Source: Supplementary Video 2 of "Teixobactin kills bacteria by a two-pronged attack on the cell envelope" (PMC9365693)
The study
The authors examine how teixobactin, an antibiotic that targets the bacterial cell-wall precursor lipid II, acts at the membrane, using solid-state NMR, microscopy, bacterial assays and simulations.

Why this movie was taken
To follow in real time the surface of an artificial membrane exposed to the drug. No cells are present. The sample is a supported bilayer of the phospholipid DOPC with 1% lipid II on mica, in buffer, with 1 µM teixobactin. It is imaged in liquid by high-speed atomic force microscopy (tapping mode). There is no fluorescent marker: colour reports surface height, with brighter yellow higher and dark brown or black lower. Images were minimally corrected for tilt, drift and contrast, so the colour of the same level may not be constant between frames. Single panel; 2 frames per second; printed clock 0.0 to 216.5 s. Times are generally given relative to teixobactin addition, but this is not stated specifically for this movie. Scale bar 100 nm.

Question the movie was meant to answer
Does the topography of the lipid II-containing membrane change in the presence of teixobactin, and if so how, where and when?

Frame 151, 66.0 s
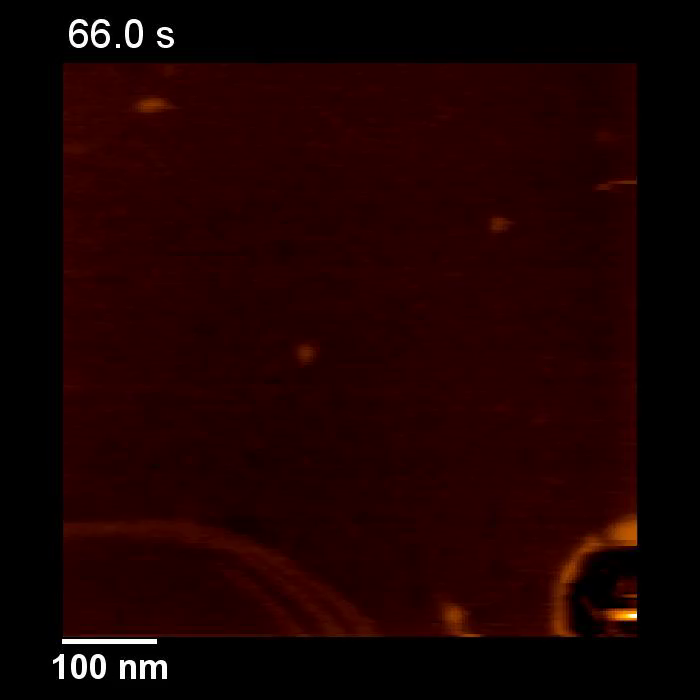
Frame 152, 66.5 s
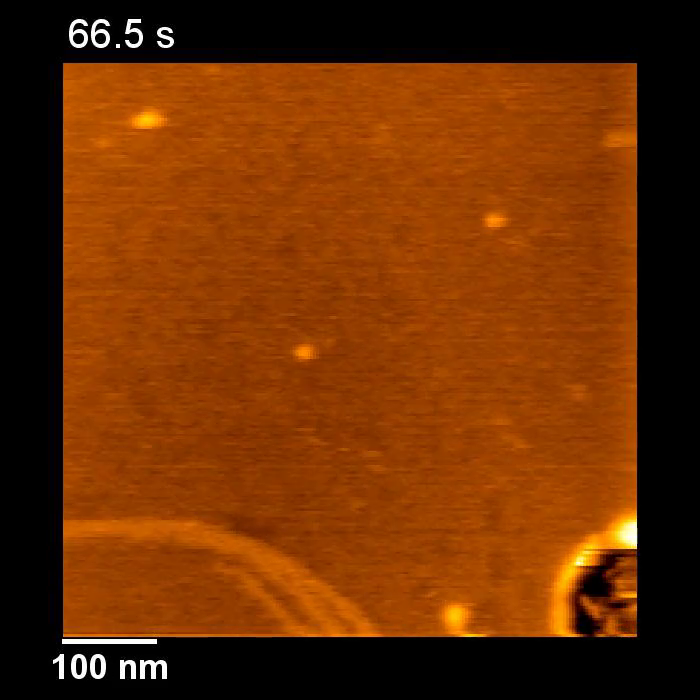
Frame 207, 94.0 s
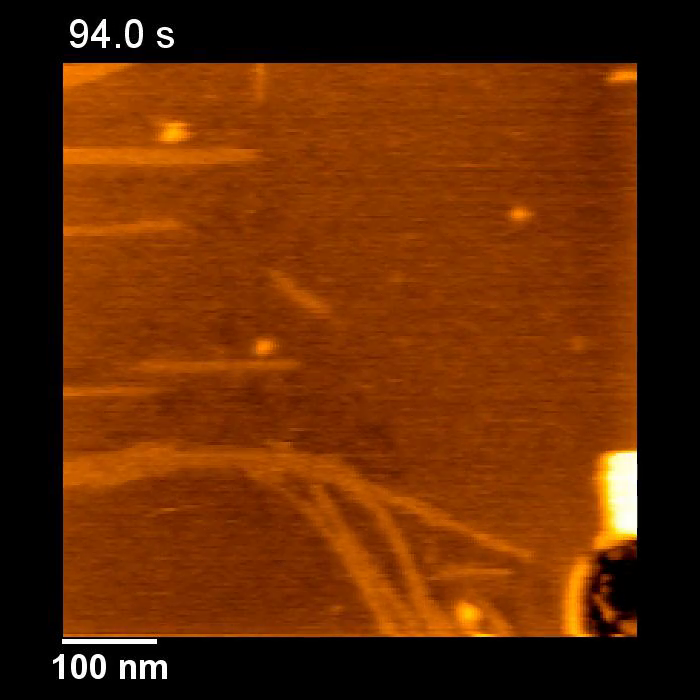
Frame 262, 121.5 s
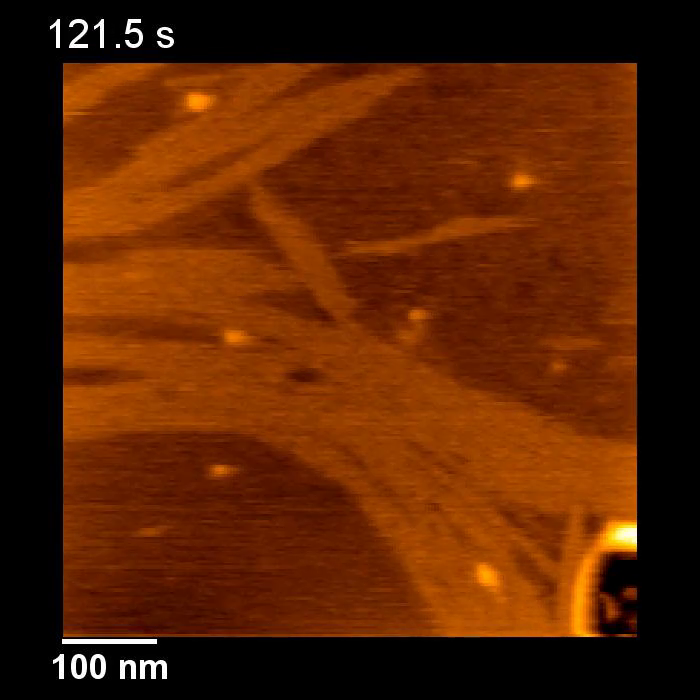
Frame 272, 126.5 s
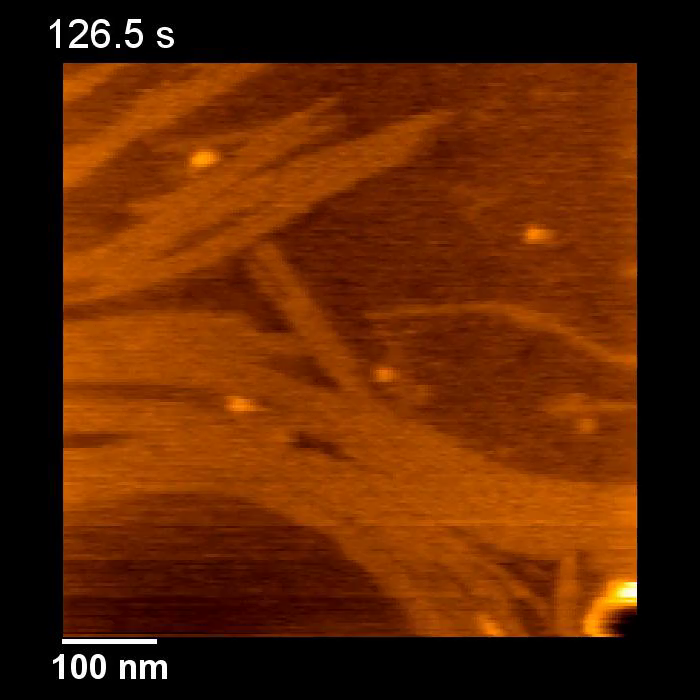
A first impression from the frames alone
A tall body at the membrane edge grows, then drops as long strands appear next to it. Seen: tall material on the pit margin extends about 50 nm from 91 s. Between 97.5 and 98.5 s it falls back by more than half, while strands totalling about 300 nm appear across previously bare bilayer, running to this region. They thicken into a band ending there by 105 s. Inference: the block may be a store of drug-lipid material or a vesicle that spills preformed fibrils or lipid into the bilayer, so some assembly may be delivered rather than nucleated in place. Alternative: strands sliding in simply knocked it out of place, or the timing is coincidence.

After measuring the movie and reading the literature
Tall membrane-edge lump collapses as drug strands arrive
In one event in one movie, a tall lump at the rim of a hole in an artificial membrane swelled for about ten seconds and lost nearly two thirds of its visible area within one half-second scan, the same scan in which antibiotic–target strands appeared across bare membrane leading to it; what links the two is untested.

The tests that would decide the cause cannot be run here: the body's height is clipped, it is cut by the image border, nothing is labelled, and there is one event.

Teixobactin binds lipid II and the complexes join into fibrils on the membrane. In this movie a bilayer with a hole at the lower right is scanned twice a second, and on the hole's upper rim sits a tall body.

The observation holds (1 event, 1 movie). The body's area grew from about 200 nm2 at 86 s to 3261 nm2 at 97.5 s and was 1204 nm2 one scan later. Its upper margin advanced about 54 nm from 91 s and fell back about 66 nm while the surrounding sheet stayed still. In the scan of the drop, strands appear along a path without signal in the eleven scans before. Strand area on that side rose from 2105 to 8292 nm2 in two scans. The ground the body had covered is then at bilayer-plus-fibril level. Only one other partial loss in stable framing passes the same test, a smaller one at frame 222.

The link is not shown. If the body spilled fibrils, strands might be expected to extend outward from it; instead the strand is faint along its whole length when first seen and sharpens in place, though release within one scan would look the same. Strands also swing and lengthen quickly elsewhere without a tall body, appear in Video 1 without one, and grew throughout on the left. Tall transients at 136-139 s fade with no new strand. 

Coincidence in time is not remote: seven of 83 two-scan gains in this region reach 3000 nm2, in six clusters, and only one falls on the drop. The shared place makes chance less likely, but I cannot put a number on that. 

Order would help, and I cannot fix it. The base of the body stepped toward the hole in frame 214, before any strand signal, which speaks against a push by the strand; but the base had been at similar rows earlier. 

My weak preference is that a loose lump at the edge was displaced as a mobile strand settled there, perhaps with the tip's help (0.42, inference). Collapse that cleared the ground, coincidence and delivery remain.

The paper's Extended Data Fig. 5a jumps from 87 to 100 s and does not mention the body. The nearest work opened is plectasin assembly starting at the membrane edge; the timed pairing is what remains as new. Unclipped heights of scans 213-216 and a wider view to the right would be the next step.

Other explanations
1. Body collapsed by itself or under the tip and the cleared ground let strands settle. For: base step in frame 214 (weak, see above); right-hand strand area rises only after the drop. Against: most of the strand path was never covered by the body. About 0.23. 
2. Coincidence. Seven of 83 overlapping two-scan gains on the right reach 3000 nm2; they form six clusters (216-217, 220, 227, 232, 242, 254), one of them at the drop; the gain at 216 is second of 83. So a random scan would meet such a gain about 8% of the time, before the shared place is counted. Tall transients at 136-139 s lie beside a strand already present and fade with no new strand. About 0.2. 
3. Store that spills drug-lipid material or preformed fibrils (first reader). For: same scan, same place; lost body at least about 2000 nm2 x 5 nm against about 6000 nm2 x 0.8 nm of early strand. Against: no outward growth from the body seen; left-side strands with no such body grew from 18,527 to 50,057 nm2 over 90.5-105 s; right-side area keeps rising after the body is nearly gone. Fast release within one scan would look the same, so it is not excluded. About 0.12. 
4. Pure imaging artefact. Flat edges and streaks show tip interaction, but growth over about 20 scans in still surroundings argues against. About 0.03.

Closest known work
Nearest: PMC11222147 (plectasin, opened at HS-AFM passages): lipid II-dependent assembly by HS-AFM 'starting from the membrane edge and then growing inwards'. Same: target, DOPC with 1% lipid II, edge involvement. Different: drug, and no tall body that drops is described in the passages read; its videos were not seen. 
PMC9365693 (source, opened): same strands and pit, event omitted. 
PMC12735085 (Pep-1, opened): rims about 1 nm high and bright particles at bilayer edges, read as peptide-lipid aggregates; lower, slower imaging, no fibril arrival. 
PMC9268156 (DNA origami, search summary only): formed objects diffuse and assemble on a bilayer. 
Left as new: one timed pairing of tall-body loss and strand appearance at a bilayer edge; not found in searches of checks.

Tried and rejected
Drift as cause: rejected for frames 203-223. Early disappearance at frame 32 (3952 to 0 nm2) as a second event: not counted, the view shifted. Order of events: body and strand change within the same 0.5 s scan; the base step in frame 214 looked like a lead, but the same row range occurs earlier (187-213 maximum 485, some strips with no detection), so I withdraw it as evidence of order. Strand hidden before 215: no signal above null in 204-214, but mobile fragments near its left end in 211-214 and a fast sweep could be missed. Volume balance: impossible with clipped height. Step size as a signature: not unique, seven of 83 two-scan gains reach 3000 nm2. Scan direction read as bottom to top from drifting frames 271, 272 and 279; 272 is only partly clear. Pit closing from about 3000 to under 100 nm2: framing and contrast change, nothing concluded.

